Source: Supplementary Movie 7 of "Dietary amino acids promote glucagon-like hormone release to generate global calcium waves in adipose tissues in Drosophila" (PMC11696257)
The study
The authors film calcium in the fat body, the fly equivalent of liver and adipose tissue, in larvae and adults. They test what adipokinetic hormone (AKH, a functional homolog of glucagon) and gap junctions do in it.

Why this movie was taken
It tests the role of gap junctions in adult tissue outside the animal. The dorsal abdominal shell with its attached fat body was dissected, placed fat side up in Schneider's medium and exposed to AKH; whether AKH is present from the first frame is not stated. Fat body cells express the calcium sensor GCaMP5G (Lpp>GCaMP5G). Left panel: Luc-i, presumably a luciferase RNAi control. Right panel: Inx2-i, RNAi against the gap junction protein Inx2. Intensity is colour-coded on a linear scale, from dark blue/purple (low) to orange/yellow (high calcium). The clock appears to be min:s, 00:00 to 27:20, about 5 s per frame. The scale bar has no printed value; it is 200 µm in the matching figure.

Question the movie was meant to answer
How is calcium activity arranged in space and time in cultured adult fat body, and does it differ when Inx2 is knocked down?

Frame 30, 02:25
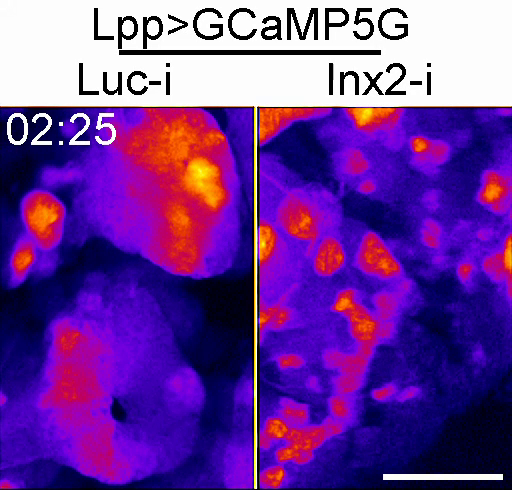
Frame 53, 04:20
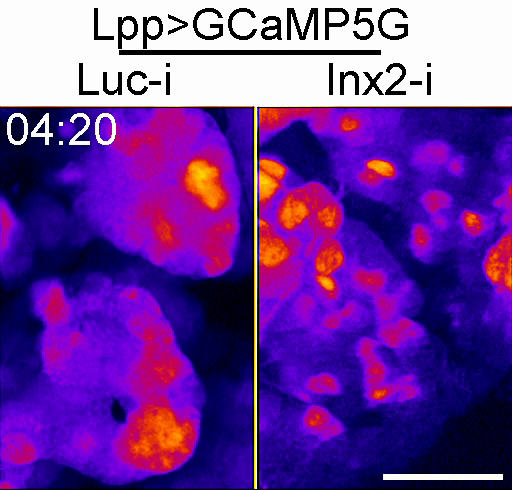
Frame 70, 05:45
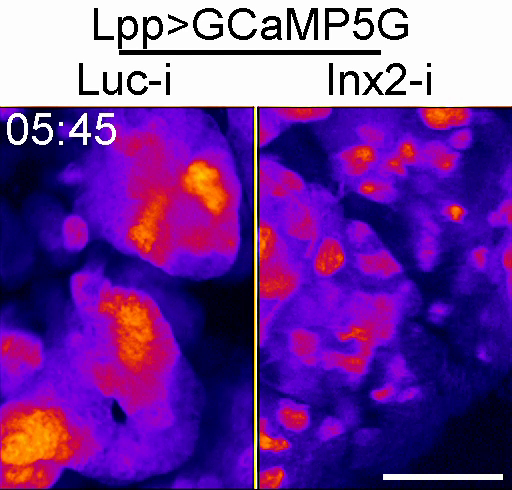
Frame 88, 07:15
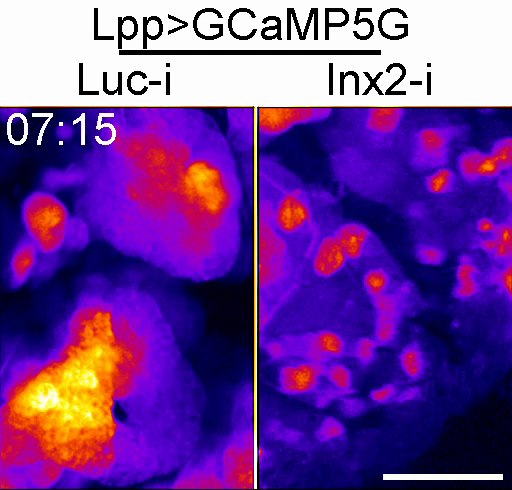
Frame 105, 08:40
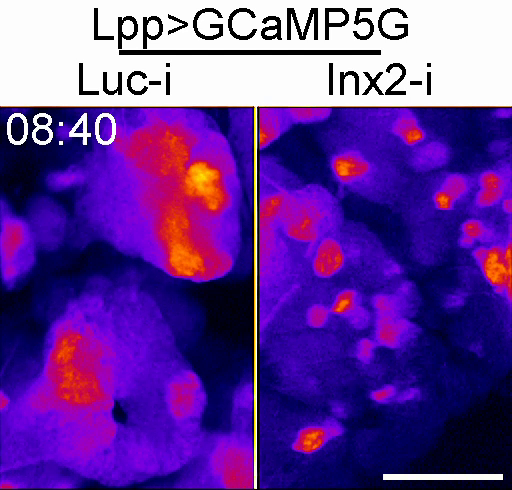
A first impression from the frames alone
The marginal initiator keeps its interval while the wave slows, so the lobe goes from one wave to two at once; this argues against re-entry round the hole. Seen: the lobe surrounds a small hole, and activity runs margin, apex, cleft, so a wave circling the hole is a natural hypothesis. In the first round activity even appears to continue from the cleft flank round the lobe's end (02:20-03:50). But margin onsets (about 02:40, 08:25, 14:15, 20:05, 25:55) stay 5:45-5:50 apart while the passage slows. Margin onset falls about 70 s after the cleft-side peak at first, then roughly 45 and 10 s after, then about 30 and 45 s before it. By 21:00-22:05 and 26:30-27:20 two zones coexist in the lobe, and moderate activity bridges them near the hole. Inference: a re-entrant circuit should lengthen its period as conduction slows, and each round should follow the wave's return. A constant interval favours a local pacemaker or outside input, with re-entry possible only in round one.

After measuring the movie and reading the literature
A fat lobe drifts into two calcium rhythms
In one lobe of cultured adult fly fat, calcium waves that at first seemed to chase round a small hole instead start each round at the outer edge, and because the far side repeats more slowly the two sides drift until both are lit at once.

What is missing comes first. No cut or ablation was done, the formal rotation count was inconclusive, and this is one lobe with five edge onsets and four complete rounds.

The lower control lobe surrounds a small hole, so a wave running margin, apex, cleft invites the idea that it circles the hole and re-excites its start. After converting colours to intensity and registering the lobe, the first reader's observation holds. The margin repeats at 365, 346, 352 and 340 s; the cleft flank at 363, 392, 384 and 381 s. Margin onset moves from 61 s after the cleft peak to 71 s before it, preceding it clearly in two of five rounds. Two bright zones end up sharing the lobe.

'The wave slows' is only half right. At 122 um from the margin the delay shrinks from 108 to 58 s; at 277 um it grows from 253 to 352 s. The change along the path is gradual, and no beat is dropped.

Re-entry is best tested on the bottom arm, which should carry the wave from cleft to margin every time. It does so in one of four rounds. Bottom onset then trails the lower right by 11, 58 and 70 s, the wrong way round in three of four. In round one the margin lights as a separate spot while tissue between it and the approaching front is at 0-5% of its rise. That isolation does not last: in rounds three to five the whole right edge fires almost together, so a fixed point initiator is too narrow a description. The edge still leads the interior right of the hole in five of five.

I think the edge-led part and a slower cleft side drift apart (about 55%). Failing conduction into the cleft remains a strong rival (35%): front order stays monotonic and amplitude falls late. Against it, rise time is nearly unchanged, and the left body starts before the cleft in two of three rounds. That any region is rhythmic by itself is inference; out-of-plane input cannot be excluded.

The paper already says local waves come from multiple independent pacemakers. Fig. 3H, I and Supplementary Fig. 6E, F show stills, active area and neighbour correlation, not intervals or direction. Repeat foci are known in wing discs (PMC5317010), and rhythm steps with reversing phase waves in coupled gut pacemakers (PMC4740389). Larval fat shows unequal intervals in one movie, without a comparable ring. This is a clear single case of a known kind of behaviour.

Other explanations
1. Re-entry round the hole. For: in round 1 (1 of 4) the bottom front runs cleft to lower right. Against: reversed in 3 of 4; margin spot in round 1 appears 56 s before lower right with tissue between at 0-5% of rise; margin precedes cleft peak in 2 of 5. About 5% as driver of rounds 2-4; about 15% as contributor to round 1.
2. Progressive conduction slowing from apex to cleft, paced by the edge. For: monotonic order, gradual drift, falling amplitude, no dropped beat. Against: 20-80% rise time at the cleft point hardly changes (47, 45, 49, 51 s over the last four rounds), and the left body starts before the cleft in 2 of 3 measured rounds (304 vs 393 s, 747 vs 786 s; after it in the third, 1191 vs 1174 s). About 35%; may coexist with the preferred account.
3. Hidden input to the edge from below the plane or a neighbour. Single plane, cannot be excluded. About 20% (bears on where the rhythm comes from, so overlaps with others); also argues against re-entry.
4. Shared AKH pulses. Against: different intervals in one dish (about 300, 350, 380, 451 s). Under 5%.
5. Artefact (drift, scaling, splice, threshold). Checks in checks. About 3%.

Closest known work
Nearest, opened: PMC4740389, gap-junction-coupled intestinal pacemaker cells, model with recordings: frequency plateaus, phase slips and phase waves that change apparent direction. Same kind of behaviour; differs in tissue, time scale and geometry, and shows dropped beats that this movie does not.
PMC5317010 (opened): fly wing discs; each new calcium wave starts in the sub-region where the last one began. Same: repeating focus. Differs: passages read have no ring or drift to two zones.
PMC11696257 (source, opened): multiple independent pacemakers, no site intervals.
PMC6180170 (opened): liver lobule waves from pericentral cells, gap-junction exchange needed in the model; passages read have no drift or re-entry test.
Abstracts only: PMC7031392, PMC7070090 (true circulating waves in cardiac tissue rings), PMC8601605, PMC4980486, PMC11213180 (preprint of source).
Left as new: one adult fat lobe in which an apparent circuit is shown by timing to be a drift between an edge-led part and a slower side.

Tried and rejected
Winding number by Hilbert phase: separates synthetic rotation from a synthetic target, but on all 3 real rings it flickers mainly between -1 and 0 with phase jumps often above 1.5 rad; -1 appears even in some later stretches, so it neither supports nor excludes rotation.
Uniform slowing: rejected; the first 122 um gets faster.
A point-like initiator in every round: rejected; the dark gap is clear in 1 of 5, weak in 1, absent in 3.
My earlier statement that cleft amplitude stays high: withdrawn; it falls in the last two rounds.
Left body as the constant driver of the cleft: it starts first in only 2 of 3 rounds.
Inx2-i panel: median interval 270 s, 5-95% 190-410 s, CV 0.19 against 0.03 in control: heterogeneous but irregular; grid points may mix cells; weak support only.
Movie 5: some sites 255-285 s, others 330-340 s, few cycles. Movie 8: 1 site with three peaks, not testable. Movie 12: simulation, intervals vary at a site.

